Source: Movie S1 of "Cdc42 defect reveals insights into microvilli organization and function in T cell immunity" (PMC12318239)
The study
The authors delete the small Rho-family GTPase Cdc42 in mouse T-lineage cells (Cdc42f/f CD4Cre), or inhibit it with a drug, and examine surface microvilli, T cell receptor (TCR) organisation, activation and adhesion.

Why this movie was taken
It compares TCRs at the contact surface in normal and Cdc42-deficient cells. CD4+ single-positive thymocytes from OT-II mice (TCR specific for OVA 323-339) were placed on a supported planar lipid bilayer presenting OVA 323-339/I-Ab and ICAM-1, a stand-in for an antigen-presenting cell. Left panel: WT (Cdc42f/f OT-II). Right panel: KO (Cdc42f/f CD4Cre OT-II). Red is TCRβ, stained with H57 Fab-Alexa 594. TIRF microscopy shows only fluorescence close to the bilayer. The caption says 20 min, one image every 12 s; the printed clock, apparently min:s, runs from 00:00 to 16:30 in the last usable frame, so the exact interval is unsure. Many frames are repeats. No scale bar is visible in the two frames seen.

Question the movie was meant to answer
How is TCRβ signal distributed at the bilayer contact over time, and does this differ between WT and KO cells?

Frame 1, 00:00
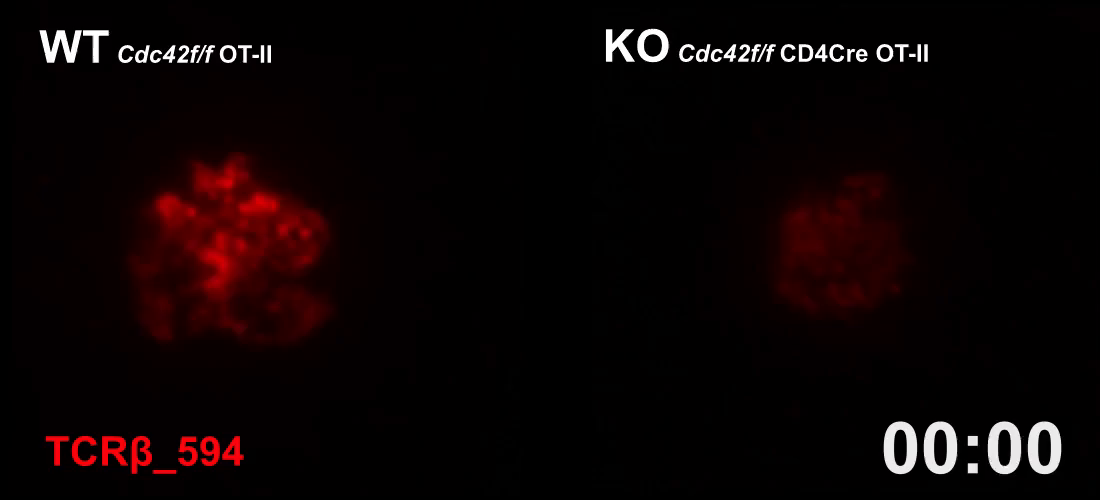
A CD4+ thymocyte carries its T cell receptors (TCRs) on a membrane folded into actin-supported microvilli, which in other T cell studies concentrate receptors at their tips and make first contact with an antigen-presenting surface. Here the bilayer supplies mobile OVA peptide/I-Ab for the OT-II TCR and ICAM-1 for the integrin LFA-1. Normally, ligated TCRs gather into microclusters, and actin flow and dynein carry them inward as integrin adhesion and actin spread the cell. Cdc42 regulates actin assembly, so the comparison asks whether losing it changes how TCRs reach and organise at this contact.

At clock zero both cells already touch the bilayer. The WT cell has a broad, lobed footprint, with TCRβ concentrated in coarse patches near the middle and in several lobes, separated by dim areas where receptors are sparse or the membrane stands off the bilayer. These patches may be merged microclusters or groups of microvillar contacts; this resolution cannot separate them. The KO cell makes a smaller, rounder contact, with weaker, fine-grained TCRβ and no dominant cluster. Fewer receptors or looser apposition could explain the dimness, since TIRF signal falls steeply with distance. The KO cell may also simply have landed later, and this is one cell per genotype.

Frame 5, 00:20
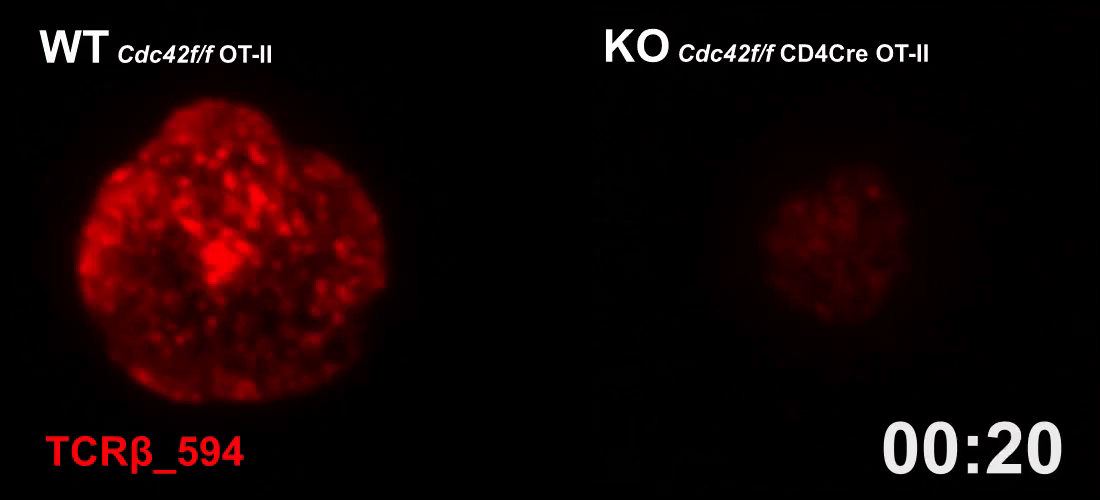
The WT cell is now spreading fast, probably because TCR signalling drives Arp2/3-dependent actin growth at its margin while LFA-1 grips ICAM-1. By 00:10 its separate lobes have joined into a rounded footprint, and by 00:20 the contact covers more than twice its starting area. At one edge the membrane pushes out a lobe with nearly even TCRβ, which then broadens and blends into the main contact, with puncta at its base: new membrane seems to arrive with receptors diffuse, before they cluster.

Many discrete TCRβ puncta now dot the contact, as expected of microclusters, though microvillar contacts could look similar. The irregular middle patch has tightened into a compact cluster within about ten seconds, probably by local compaction or closer apposition, since long-range inward transport would take longer.

The KO cell scarcely spreads; its TCRβ stays faint and grainy, with one small spot near the edge. Late landing remains possible, but this contact is not growing as the WT contact does.

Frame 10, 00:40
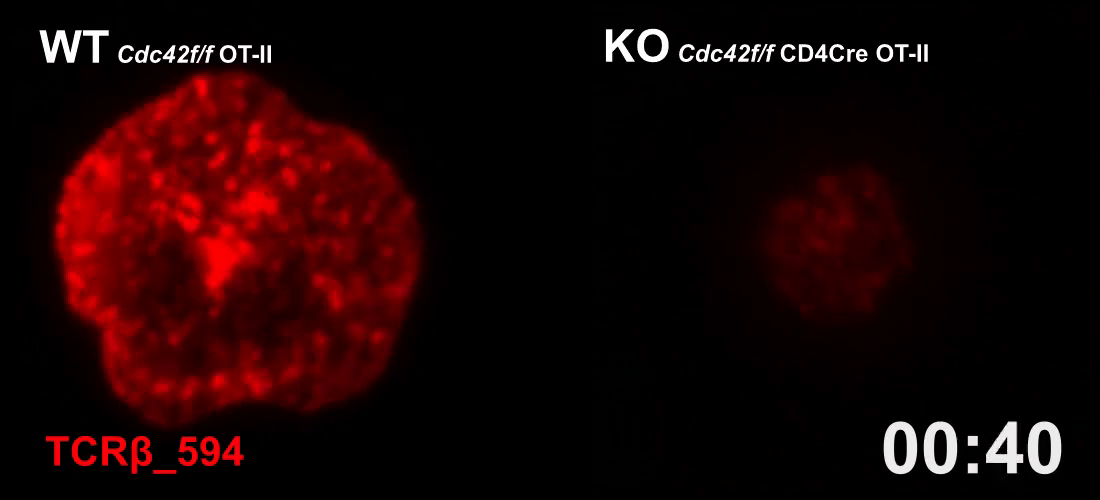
The WT cell is still spreading, but more slowly: its contact gains roughly a third in area, against more than doubling in the first 20 seconds. The margin advances on most sides and leaves notches between lobes, as expected if actin-driven protrusion and ICAM-1 adhesion proceed unevenly around the edge. The formerly smooth lobe now contains discrete TCRβ puncta, supporting the idea that receptors enter new membrane diffusely and then cluster, although closer apposition of receptor-rich folds could look similar.

Nearer the middle, puncta beside the main cluster have coalesced into a second dense patch, probably by short-range merging of microclusters. The main cluster holds its place, flanked by TCRβ-poor zones, while many puncta remain peripheral, so receptors have not yet collected into one central accumulation.

The KO contact changes little beyond its outline. Its faint, grainy TCRβ forms no comparable cluster, so the cell remains attached without the WT cell's spreading, though one pair cannot establish a genotype effect.

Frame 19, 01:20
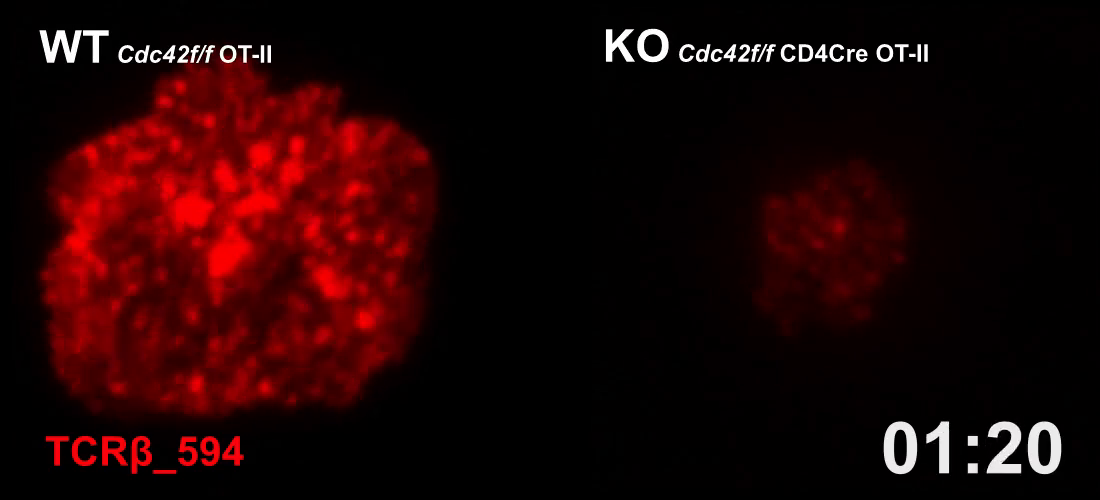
The WT cell is shifting from expansion to receptor gathering: its contact grows only about a seventh in 40 seconds, while TCRβ becomes coarser and more concentrated. The margin turns scalloped, with small lobes extending on one side as the opposite edge draws back slightly, so protrusion and retraction are probably now nearly balanced. Beside the main cluster, closely spaced TCRβ stripes and puncta close up into a solid third patch by 01:00, the clearest sign yet of short-range coalescence, probably of microclusters pulled together by actin flow. The main cluster stays put and becomes more compact. Puncta also appear in the formerly TCRβ-poor zones around it, through inward movement or closer membrane apposition; single puncta cannot be tracked well enough to decide.

The KO contact widens too, by about a tenth, partly as one edge extends, but it remains about a sixth of the WT area. By 01:20 its faint TCRβ resolves into distinct small puncta, two of them standing out near the middle. Some local receptor concentration, or closer apposition of membrane tips, therefore seems possible without Cdc42, though far weaker than in this WT cell.

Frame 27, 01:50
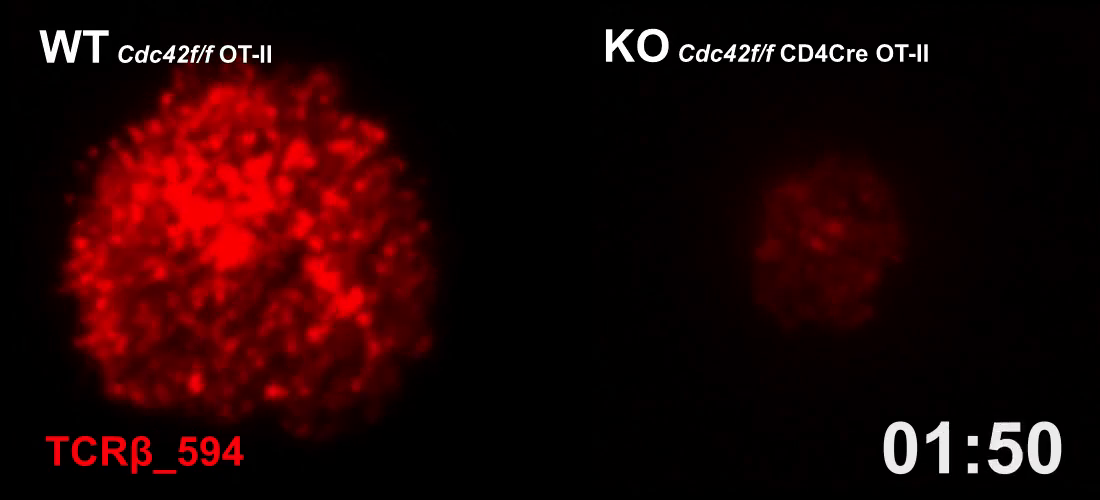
The WT cell has stopped expanding and is sweeping its receptors inward. The second and third TCRβ patches broaden and join by 01:50, reaching toward the main cluster, which still holds its place. Smaller puncta crowd around them, while a chain of puncta across the contact thickens into an elongated patch. Outlying puncta as a group shift toward the middle by roughly a tenth of the contact radius per minute, as expected if actin flow is carrying microclusters inward to merge, although near-saturated signal exaggerates fusion and closer apposition could add brightness. In OT-II CD4 T cells on the same kind of bilayer, a microvillus membrane protein moved inward together with TCRβ (PMC6128830), so the moving puncta could also be receptor-bearing microvilli. The accumulation is still multifocal and off-centre.

The margin changes too: the edge nearest the merging patches draws back by 01:40, becoming finely serrated, and by 01:50 isolated TCRβ puncta lie just outside it. These are probably receptors on retraction fibres or thin protrusions still touching the bilayer. A dim lobe extends at the opposite margin, so the cell is remodelling its contact rather than simply contracting.

The KO contact widens only slightly. Its two brightest puncta persist side by side near the middle, without WT-like gathering.

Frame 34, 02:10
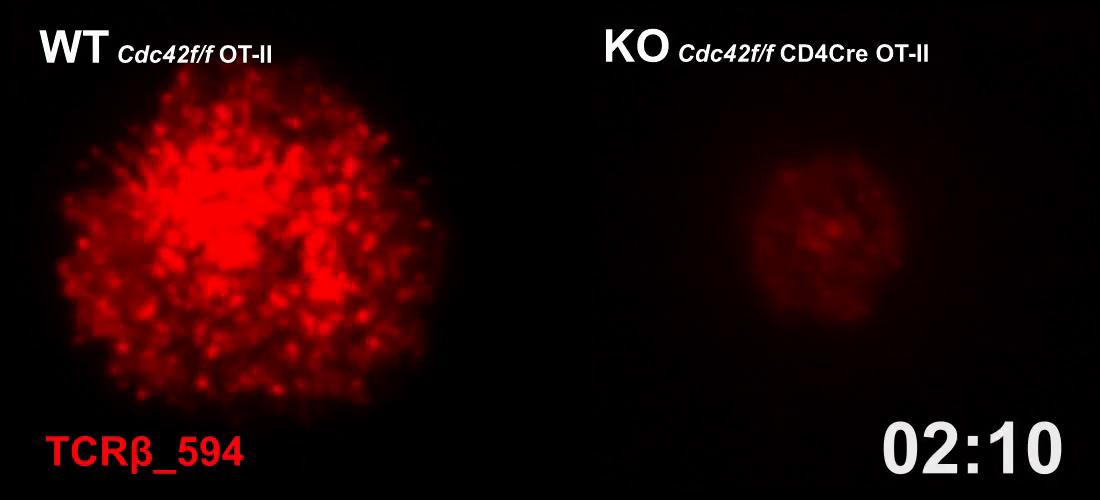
The WT cell is now gathering its TCRs into one dominant accumulation. The joined patches fill in and then close the gap to the main cluster by 02:10, forming a large, nearly continuous TCRβ-rich area, still off-centre. Membrane toward the nearby margin grows dimmer between its puncta, and short radial rows of puncta point toward the accumulation. Peripheral loss alongside central gain strengthens the case for inward transport, probably by retrograde actin flow with dynein assisting, over brightening from closer apposition alone, although saturation hides the patch's internal structure. The elongated patch compacts but remains separate, and many puncta still lie peripherally, so gathering is incomplete.

The margin near the accumulation becomes more ragged, and the dim lobe on the opposite side has drawn back, so that extension was transient and the contact is shrinking slightly.

The KO contact becomes rounder without spreading. Its faint mid-contact puncta persist as a small, blurred focus, showing at most weak local clustering.

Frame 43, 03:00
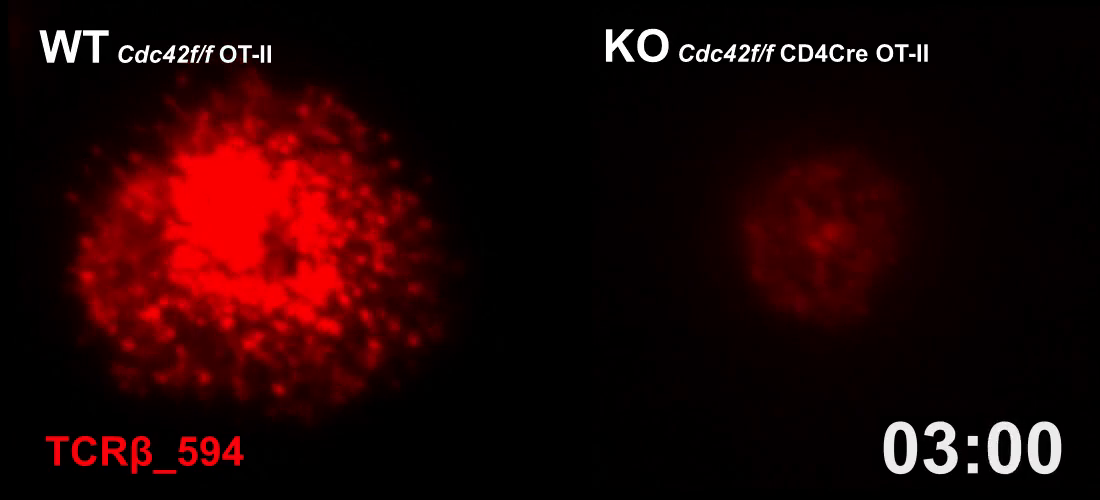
The WT cell has packed most of its brightest TCRβ into one solid accumulation resembling an early central supramolecular cluster (cSMAC), though still off-centre. By 02:40 the gaps within it have filled, and by 03:00 the short rows of puncta radiating from it have largely been drawn in, leaving a smoother, more compact edge. Surrounding membrane dims and its puncta look smaller and sparser, especially toward the nearer margin, which supports continued inward transport, probably by actin flow and dynein.

The elongated patch has not simply moved into the main cluster: puncta between them coalesce into a curved band joining the two around a TCRβ-poor pocket. That pocket persists, so receptors are either excluded there or the membrane stands off the bilayer. Beyond the elongated patch, the margin extends a faint, TCRβ-poor fringe, so the edge still remodels while receptors gather.

The KO contact keeps its size and weak mid-contact focus, with no comparable accumulation.

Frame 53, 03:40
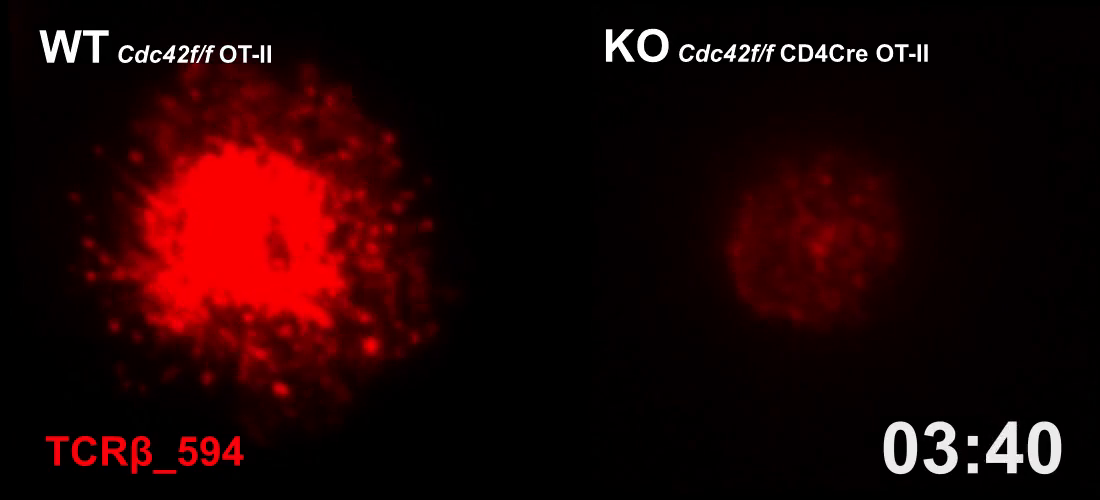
The WT cell is merging its TCR-rich areas into a single large cSMAC-like accumulation and centring it within the contact. By 03:20 the main cluster, elongated patch and curved band are nearly continuous, leaving only a shrunken TCRβ-poor pocket, where receptors may be excluded or membrane held off the bilayer. The accumulation's centre, more than a quarter of a contact radius off-centre at 03:00, lies within a tenth of a radius of the middle by 03:40. Joining of material on both flanks and withdrawal of the nearer margin probably shift it more than movement of the original cluster.

As that margin withdraws, its dim membrane gives way to radial TCRβ streaks by 03:20. Bright material then builds up against the accumulation and joins it by 03:40. Receptors are therefore probably carried inward with retracting membrane as well as by actin flow, though denser folding could also brighten this zone. Isolated puncta stay outside, some in line with the streaks, probably on retraction fibres still bound to the bilayer.

The KO contact broadens slightly and is now about half again its starting area. Its two mid-contact puncta draw together and merge by 03:30 into one small focus near the middle, while fainter puncta stay scattered. TCRβ thus does gather locally in this cell, on a far smaller scale.

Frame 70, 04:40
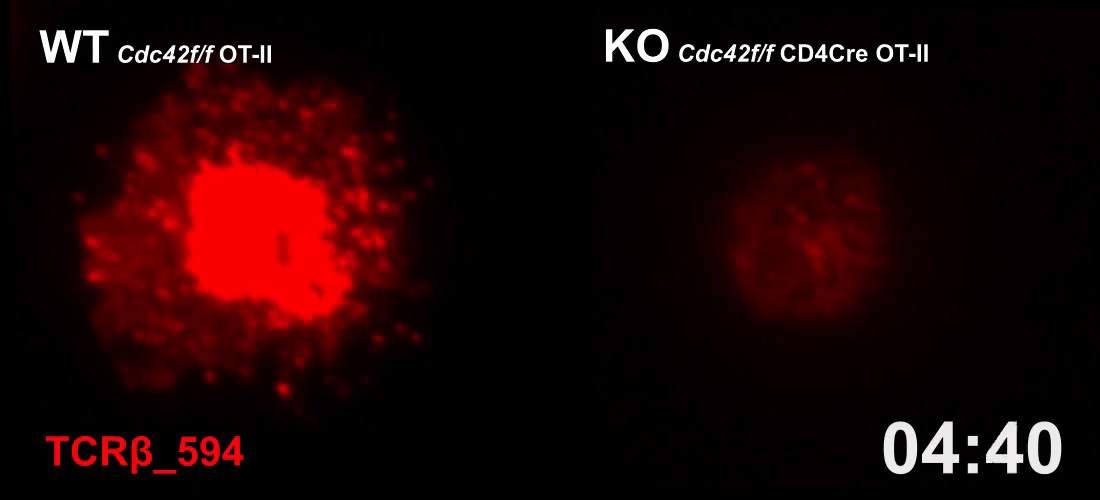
The WT cell is re-extending the margin it had just withdrawn while packing its TCRs into a denser, sharper-edged cSMAC-like accumulation. The bright zone beside that margin thins from 04:10, and between 04:20 and 04:30 a broad sheet with low, fairly even TCRβ spreads outward there, covering ground where only isolated puncta had remained. Such a quick return fits renewed Arp2/3-driven protrusion, probably helped by retraction fibres still anchored to the bilayer. By 04:40 brighter puncta stand out in the sheet, again suggesting that receptors arrive diffusely and then cluster.

The accumulation's brightest core shrinks by about a tenth, but the core with its bright surround loses about a quarter, so the surround is what clears. Some of this may be folded membrane opening out as the sheet extends rather than receptors moving inward. The accumulation stays near the contact's centre. On the far side, puncta fuse into a solid bulge, and the TCRβ-poor pocket narrows, so merging continues.

The KO contact becomes slightly smaller and dimmer, perhaps through bleaching or looser apposition. Its mid-contact focus persists as the brightest TCRβ structure.

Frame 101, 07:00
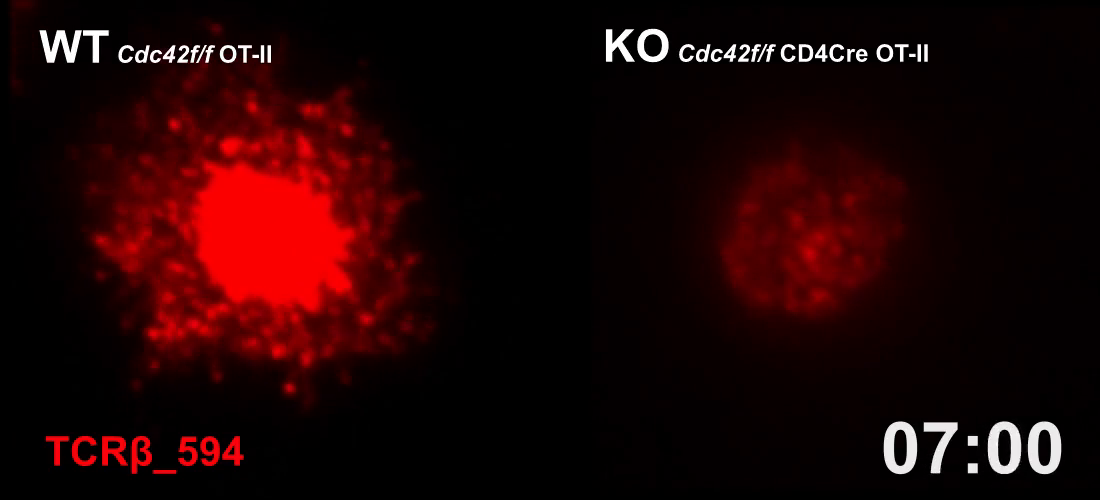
The WT cell has consolidated its central cSMAC-like accumulation into one unbroken mass while its outer contact keeps remodelling and forming TCRβ puncta. The TCRβ-poor pocket narrows steadily and is gone by 06:40, so it was not permanently closed to receptors or held off the bilayer. On the far side, puncta crowd against the accumulation by 05:50 and join it by 06:40, leaving radial teeth that suggest continued inward delivery. Despite this, the accumulation's area contracts by about a tenth, probably as receptors pack together, though saturation hides density and some could be internalised or shed.

The re-extended sheet pushes out further as a dim lobe by 05:20, then withdraws by 05:50, leaving puncta. Other margins then extend, and by 07:00 brighter puncta ring the accumulation. New microclusters are therefore probably still forming at the periphery as older ones move inward.

The KO contact broadens by only about a tenth, mainly on one side, but its total TCRβ signal rises by about two-fifths. Scattered puncta become more distinct and the mid-contact focus brightens. This recovery argues against bleaching as the main cause of the earlier dimming, and suggests closer apposition or further local clustering on a small scale.

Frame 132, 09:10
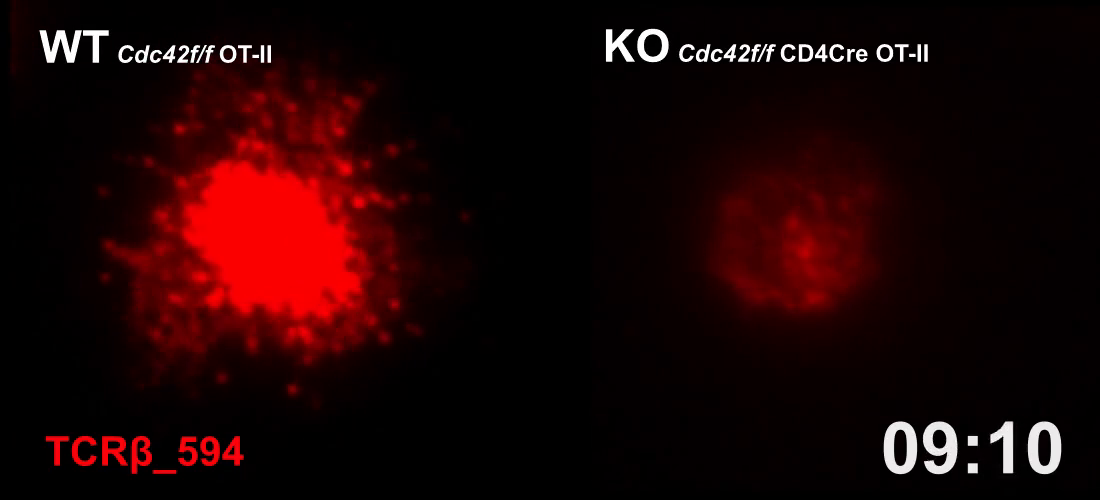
The WT cell is feeding another round of peripheral TCRs into its cSMAC-like accumulation, whose core enlarges by about a tenth by 08:20. On one side, scattered puncta crowd inward by 07:30, form a dense zone against the accumulation by 07:50 and largely fuse with it by 08:20. The margin there withdraws at the same time, leaving radial TCRβ streaks and isolated puncta, probably on retraction fibres. Receptors therefore again seem to travel in with retracting membrane as well as by actin flow, although compressed folds could add brightness.

The opposite margin extends a dim, punctate sheet by 07:50 that mostly pulls back by 08:40. A faint TCRβ sheet then spreads over the first, withdrawn side by 09:10. Protrusion and retraction thus alternate around the edge, while the surrounding puncta become sparser overall, as if delivery now outpaces replenishment.

The KO contact dims and blurs slightly and loses about a tenth of its area, especially on the side that had broadened, so that gain did not last. Its mid-contact focus stays about as bright as before, rising only briefly around 08:20, and does not become a large accumulation.

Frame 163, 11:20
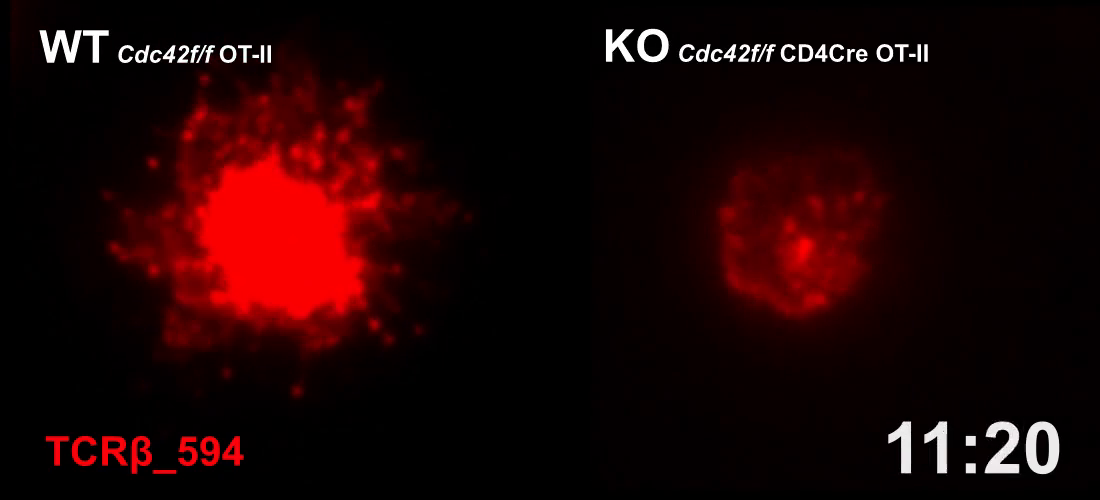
The WT cell is now maintaining its cSMAC-like accumulation rather than enlarging it: it becomes rounder while its area stays within a few percent, though saturation would hide denser packing. Radial rows of TCRβ puncta that stand out beside it at 09:50 shorten and thin by 10:20, consistent with continued inward delivery. The dim sheet seen at 09:10 pulls back by about 10:20. By 11:20 new dim membrane with fairly even TCRβ spreads elsewhere around the accumulation, one edge outlined by a row of puncta, so actin-driven protrusion and retraction still alternate. The outermost puncta barely move, as expected of receptors on anchored retraction fibres or in microvillus fragments shed onto the bilayer, which OT-II T cells release on peptide/I-Ab and ICAM-1 (PMC6128830).

The KO cell changes more than before: its mid-contact focus stands about half again higher above the surrounding TCRβ by 11:20, much of the rise coming by 09:50, and puncta become distinct along much of the margin. Local receptor clustering therefore probably can proceed without Cdc42, although closer apposition or sharper focus could contribute. The contact meanwhile shrinks slightly, and the marginal puncta have not gathered centrally.

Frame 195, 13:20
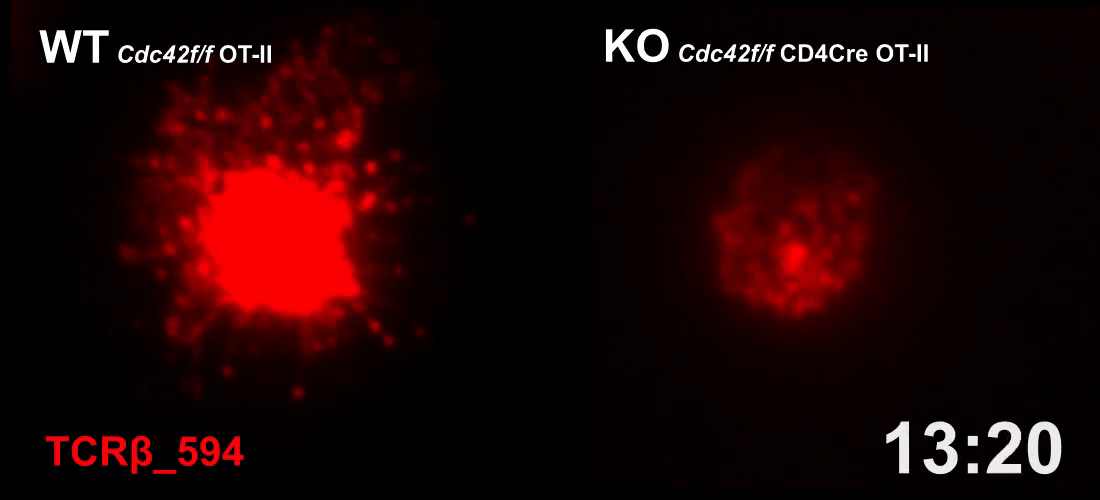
The WT cell keeps sampling the bilayer with short-lived protrusions while its cSMAC-like accumulation stays nearly constant in size. Two dim sheets with fairly even TCRβ push out on one side by 12:00, then largely withdraw by 12:30, leaving puncta, and another faint sheet extends elsewhere by 13:20. Bright teeth beside the accumulation merge with its edge around 12:30, and fewer remain by 13:20, consistent with continued inward delivery. Farther out, neighbouring puncta coalesce into an elongated patch that shortens into one bright focus without reaching the centre, so clustering can precede long-range transport. The outermost puncta again stay fixed, as anchored retraction fibres or shed fragments would.

In the KO cell, the mid-contact focus holds its brightness, though near-saturated signal now limits that comparison, while TCRβ along part of the margin becomes less prominent. Weak inward gathering without Cdc42 is possible, although changing membrane apposition could explain the fading margin. The contact shrinks slightly further, and the focus remains far smaller than the WT accumulation.

